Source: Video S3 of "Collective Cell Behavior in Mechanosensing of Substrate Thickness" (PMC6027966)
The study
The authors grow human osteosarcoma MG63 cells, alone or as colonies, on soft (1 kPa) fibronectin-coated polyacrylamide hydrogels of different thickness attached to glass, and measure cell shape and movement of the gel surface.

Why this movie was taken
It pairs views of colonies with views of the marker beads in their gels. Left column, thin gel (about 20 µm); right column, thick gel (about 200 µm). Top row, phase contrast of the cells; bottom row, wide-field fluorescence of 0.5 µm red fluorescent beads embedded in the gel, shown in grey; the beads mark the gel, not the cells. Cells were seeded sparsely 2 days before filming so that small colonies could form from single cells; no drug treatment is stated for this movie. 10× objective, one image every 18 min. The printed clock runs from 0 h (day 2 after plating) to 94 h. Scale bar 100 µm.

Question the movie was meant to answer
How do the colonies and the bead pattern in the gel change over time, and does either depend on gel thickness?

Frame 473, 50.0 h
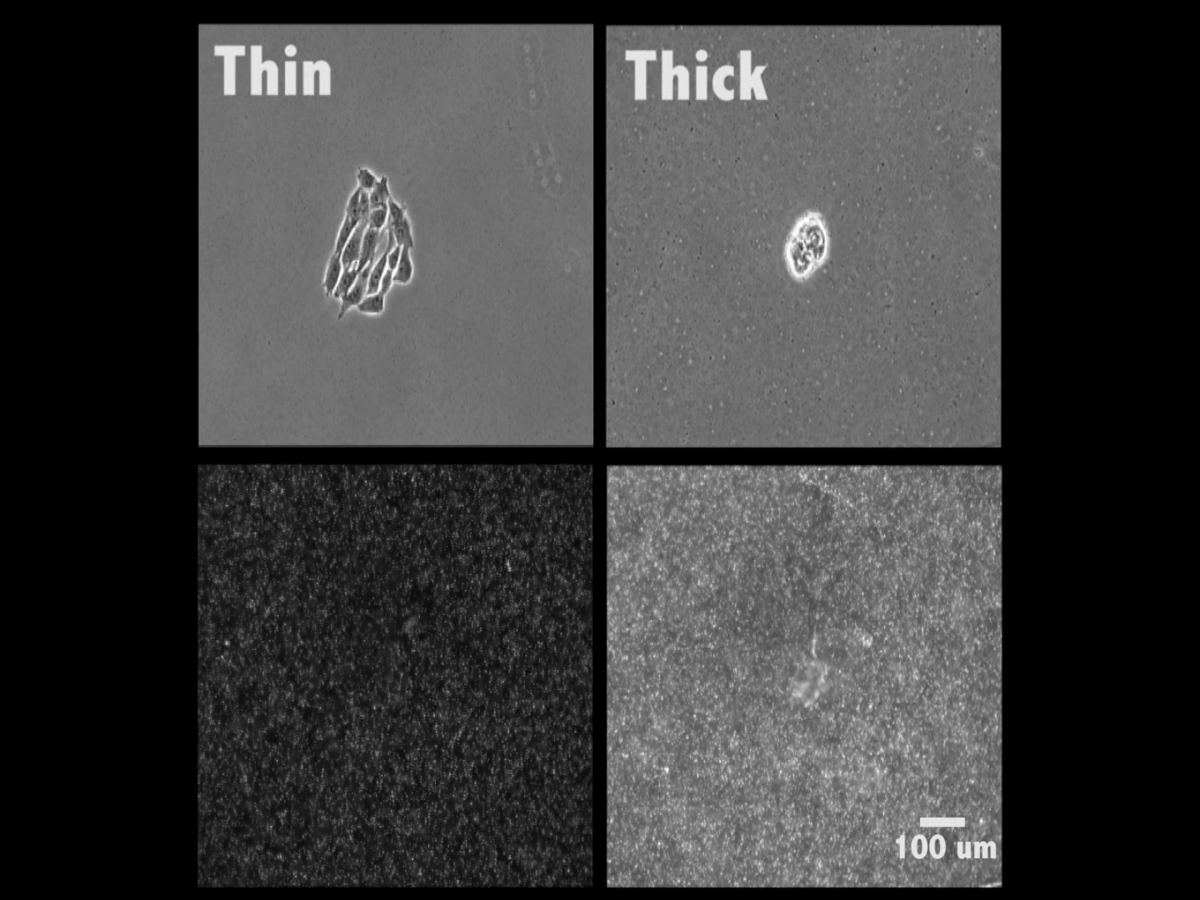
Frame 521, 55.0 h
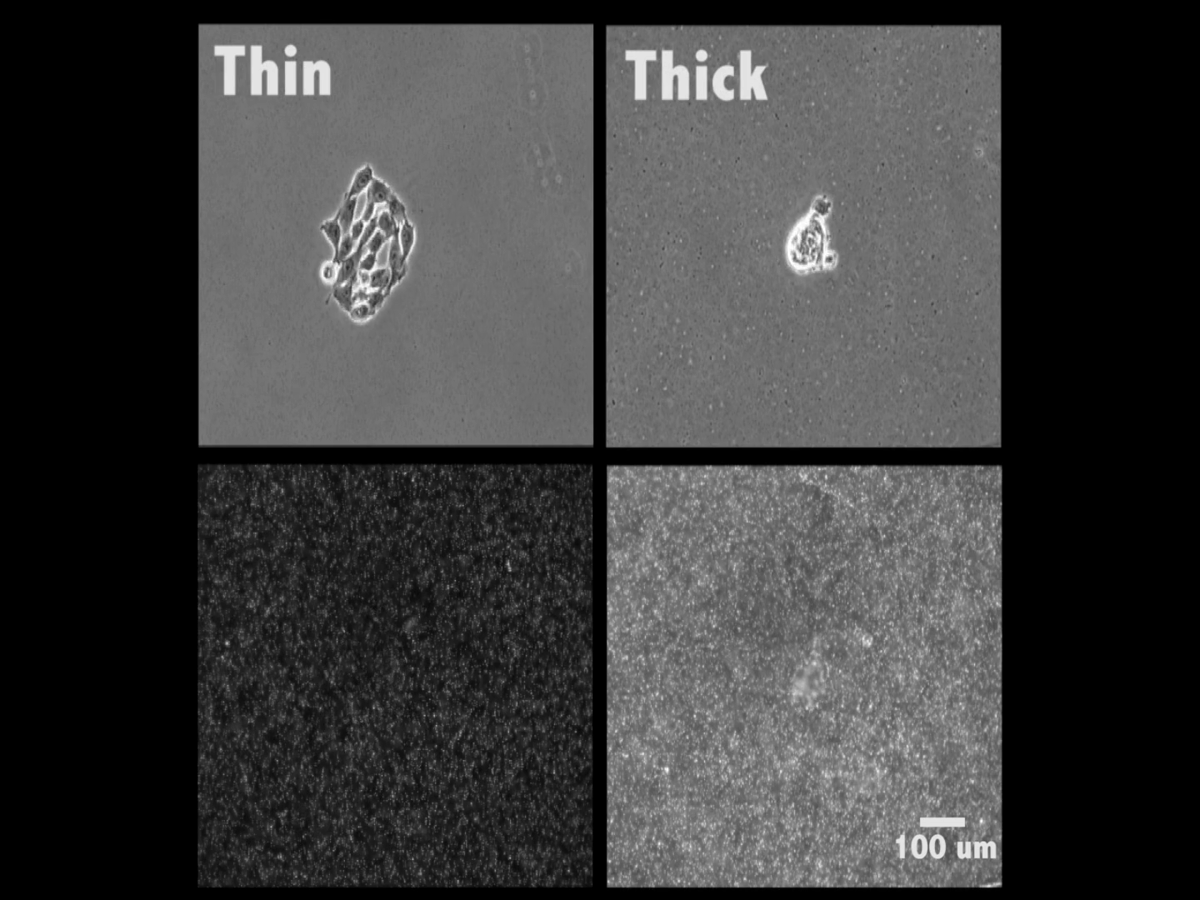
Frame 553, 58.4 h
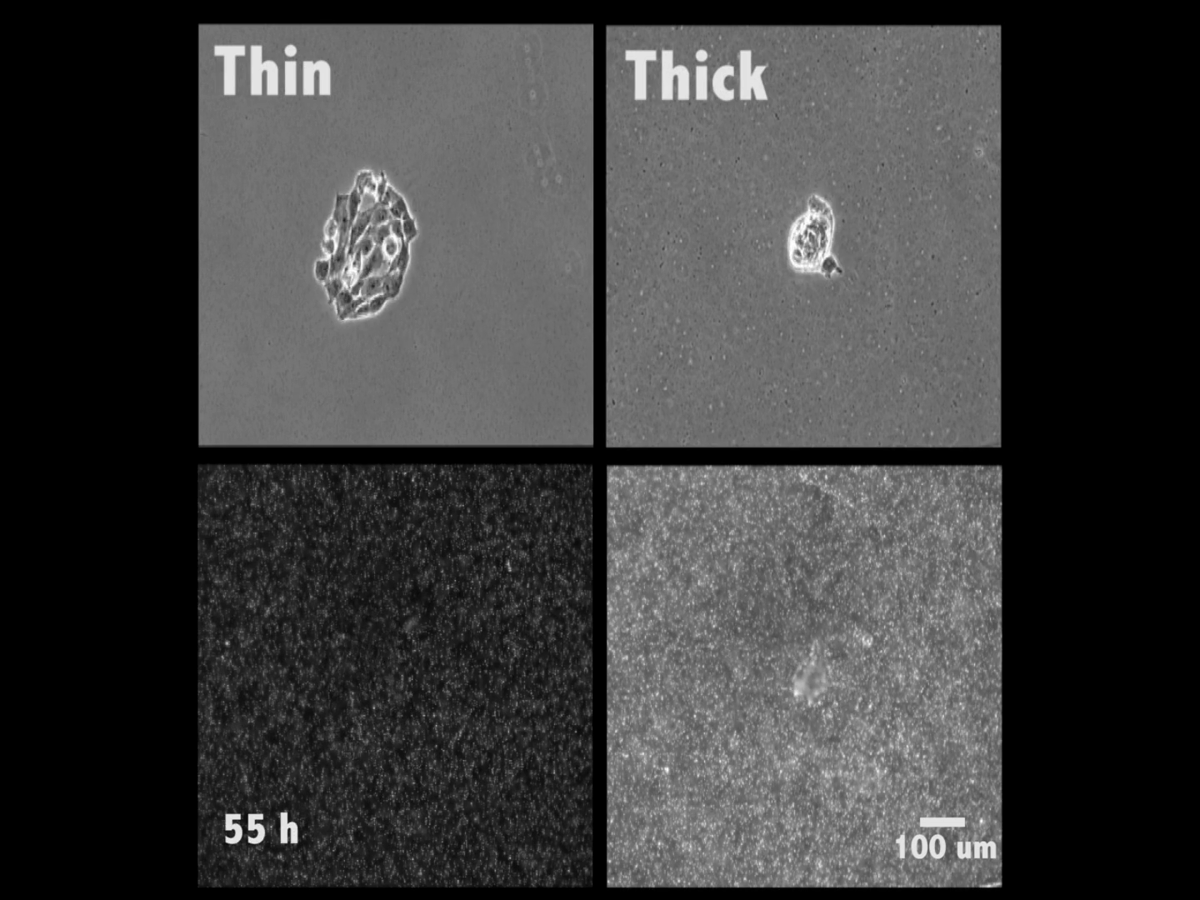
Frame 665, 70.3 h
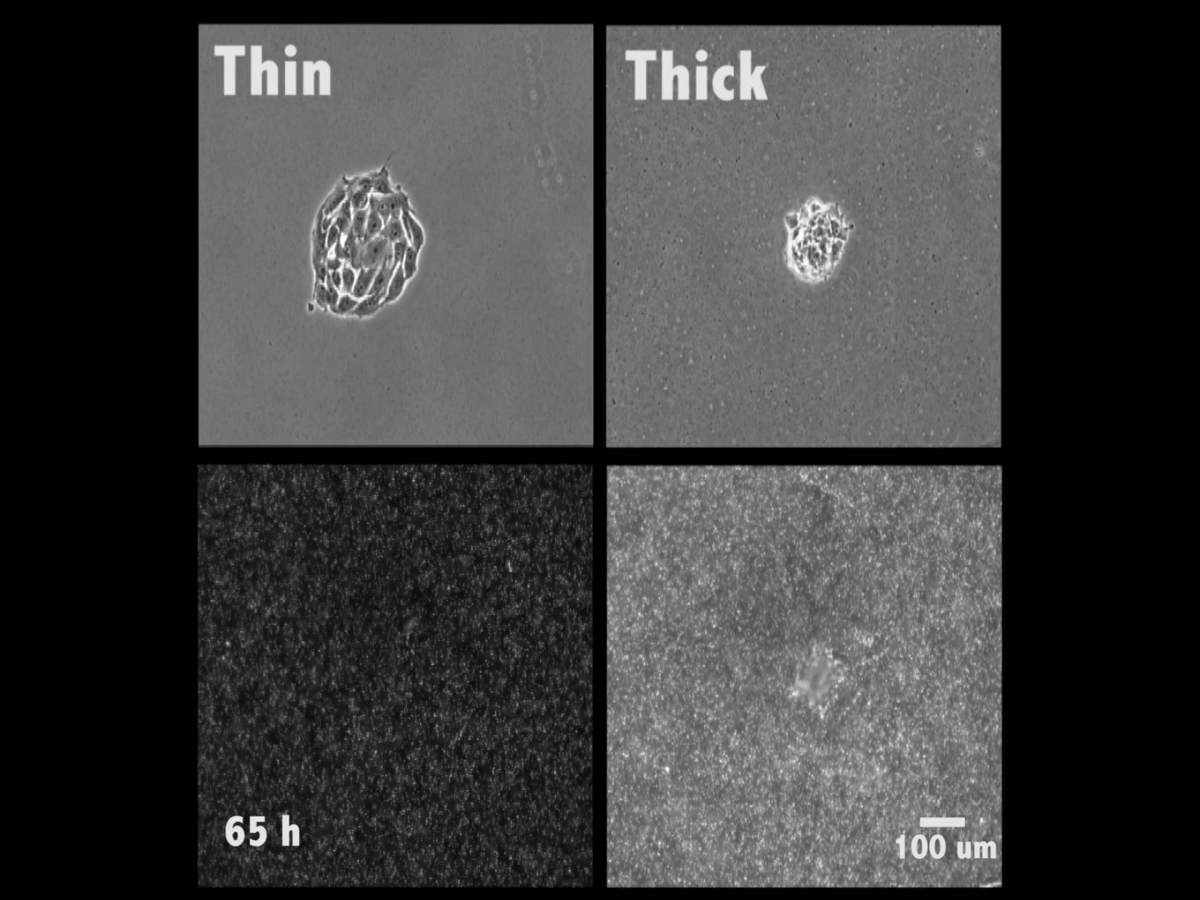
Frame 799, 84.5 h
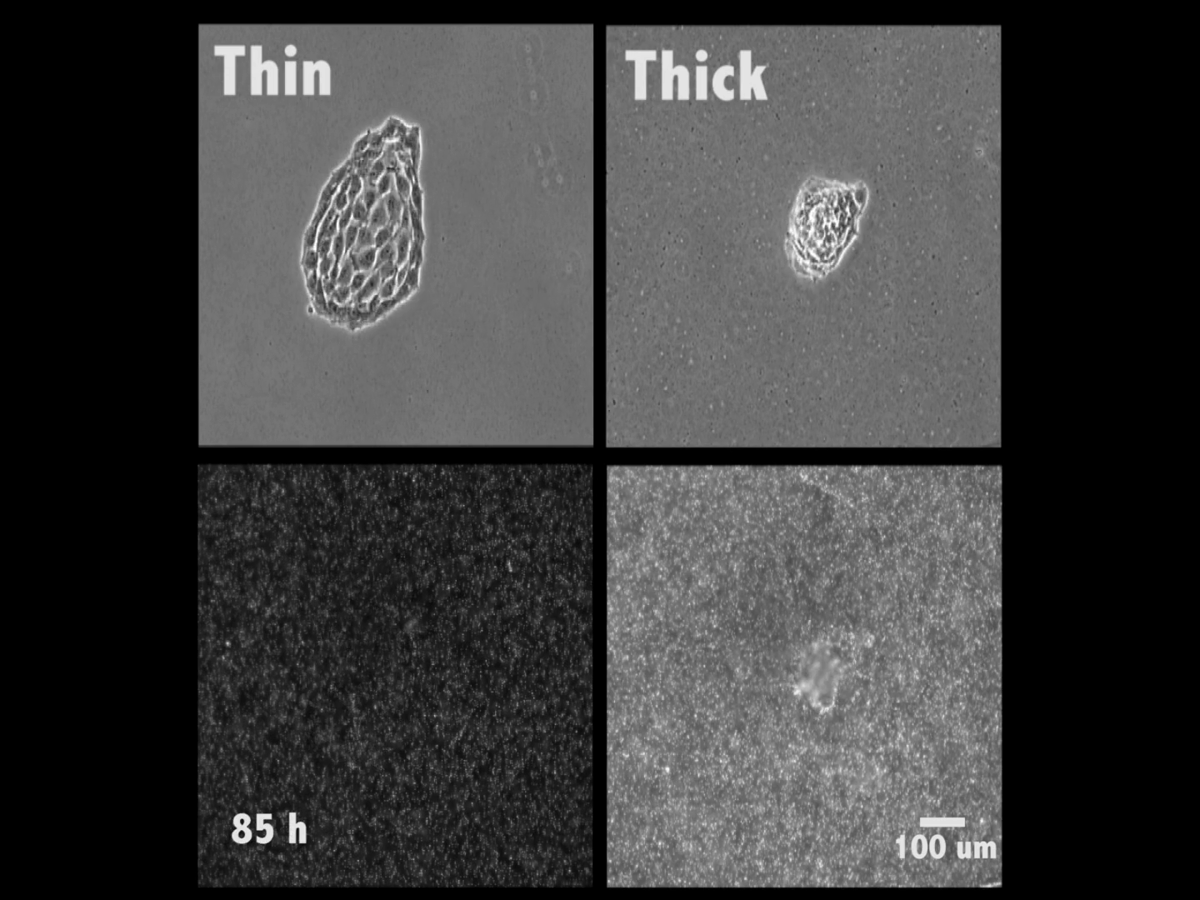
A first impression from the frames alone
The thick-gel colony advances along a gel streak toward a gel irregularity that was there from the start. A compact bright feature sits roughly 150 µm from the thick-gel cells in the first frame. Bead streaks beyond the cells (about 48.7-52 h, then clearly about 61-68 h) point toward that side. The 67 h streak runs close to the feature. At about 78-85 h the colony's angular corner ends at nearly the same place, and the kymograph shows this general side advancing while the opposite edge moves little. The notes left the asymmetric growth and the persistent side arm unexplained. Traction could crease the gel between the colony and a local defect. The crease could then guide edge cells by contact guidance, or through a local stiffness or fibronectin difference. The alignment is seen in the frames; guidance is a guess, and one colony could line up with a defect by chance.

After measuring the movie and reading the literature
Colony meets a gel speck, probably by chance
One cluster of bone-cancer cells on a soft gel grew up to a bright speck that was there from the start, but only one of four gel creases came near the speck and the cells drew back from it within 10 hours, so guidance by the speck is untested and chance is the likelier reading.

Cells on soft gels pull the surface inward, and thin cell extensions can gather marker beads into lines. The question was whether one colony followed such a line to a gel irregularity present from the start. The test that would decide it, growth direction against mapped defects in many colonies, cannot be run: there is one colony.

The irregularity is real. A bright bead cluster lies 155 um from the colony edge at 0 h by the printed bar and hardly moves. The colony grows unequally, makes a corner at 78-84 h and touches the cluster at 84-86 h.

The guiding line is weak. Of four clear transient streaks, at 83, 356, 280 and 21 degrees, only one comes near the cluster, which lies at 36-42 degrees; it passes 44 um away. Random directions give so close a best streak 33% of the time. Three of four do fall within 45 degrees, a lean with chance 5% under a limit chosen afterwards.

The order of events is mixed. In favour of guidance, advance toward the cluster ranked at the 93rd percentile at 72-84 h, after the near streak. Against it, such advance was as strong at 0-20 h (96th) and 40-65 h (89th), weak during the streak (24th), and reversed after contact (84-94 h, lowest of all directions). The farthest tip at 94 h lay elsewhere. A dark spot lies on the near streak at 68 h, and the edge arrives there at about 70 h; that it is a cell tip or fragment is inferred. Streaks may foreshadow local growth, three of four at 6 h, but four events in one colony cannot establish it.

Other movies do not help. mmc5 and mmc6 reuse the colony or field. The thick bead panel of mmc7 (Video S6) is the same bead sequence enlarged 1.333 times (r=0.943, offset controls at most 0.03), with an equally long scale bar and a different-looking colony above it. At least one pairing and one scale bar must be wrong. Bead changes follow the main movie's colony better (r=0.278 against 0.076 +/- 0.051), though not at every time and best at a 3 h offset. Micrometre values may be off by a third; angles are not. On mmc7's thin gel, one colony beside a bright object grew away from it, a weak counterexample.

The paper already describes the streaks as pseudopod pinches, 83% matched to pseudopodia and extending past the visible tip. Its figures average over directions or colonies, and the passages read mention no irregularity. The searches found durotaxis and fibre guidance but no such case. The streaks are known; the meeting with the cluster is seen once, its cause is untested, and chance is most likely.

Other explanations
(1) Pinch foreshadows growth, with no role for the defect; about 35%, compatible with the best explanation. FOR: 6 h after onset, advance along the streak ranked at percentiles 97, 88, 46 and 97, so 3 of 4 are high. AGAINST: by 18 h the ranks are 85, 78, 25 and 85; n=4 in one colony; a pseudopod and later growth of the same edge are not independent.
(2) Guidance by the gel feature (stiffness, fibronectin or contact guidance); about 8%. FOR: contact at 84-86 h; strong advance toward it at 72-84 h, after the near streak. AGAINST: that streak misses by 44 um, the bias is earlier, the edge withdraws, and the 1 mmc7 thin colony moved at 128 deg while its very bright object lay at 291-308 deg. That object may be debris and that gel is thin, so it is weak.
(3) The feature acts as a barrier or anchor that stalls the edge; about 8%. FOR: the edge along it stops and retracts after 84 h while 60-105 deg goes on. AGAINST: edges elsewhere also stall and retract; one event.
(4) Cell and bead panels do not belong together; about 5%. FOR: the same bead sequence is shown in mmc7 beside another colony; at 75 h the bead change overlaps mmc7's colony better (0.951 against 0.911); the main pairing's correlation peaks at a 3 h offset (0.353) rather than at zero. AGAINST: overlap favours the main colony at 5 of 6 times; angular change r=0.278 against a shifted control of 0.076 +/- 0.051, versus 0.148 against 0.105 +/- 0.079 for mmc7; mmc5 uses the main colony.
(5) Fixed camera or optical mark. Rejected: it scales and shifts with the beads in mmc7.

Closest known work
NEAREST: PMC6027966 (source; opened): same streaks, same colony, pseudopodia and colony-to-colony attraction. Left over: only that this colony met a pre-existing bead clump, with no tested cause. PMC11444768 (opened): cell movement produces wrinkles and larger deformation on soft or thick polyacrylamide; differs in cell type (marrow stromal cells), and the passages read do not describe guidance by a defect. PMC8786814 (opened): theory of cohesive clusters moving up a stiffness gradient; differs in that a gradient is imposed, whereas no stiffness was measured here. PMC11717197 (abstract only): epithelial clusters on soft substrates follow collagen fibres aligned beforehand. PMC3798417 (abstract only): durotaxis at patterned elastic boundaries.

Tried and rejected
Drift as the cause of the alignment: background shift under 1 px. Feature as a camera mark: rejected. mmc7 thick as an independent repeat: rejected, its beads are the main movie's and its times match to within about 2 h. One registration run returned no output and was repeated on a smaller grid. The phase panels of the two movies could not be registered (best z 4.0-4.8; bead positive control z 16.8). The detector also gave a steady 356-2 deg signal at 10-30 h: by eye it is a short group of bright beads near the edge, not a clear streak, though an arrow in mmc7 points near it at 20 h. If it is counted, 1 of 5 streaks is near the feature. Weaker signals at 114 deg (14.6-16.1 h) and 335 deg (86.4-88.7 h) were left out.

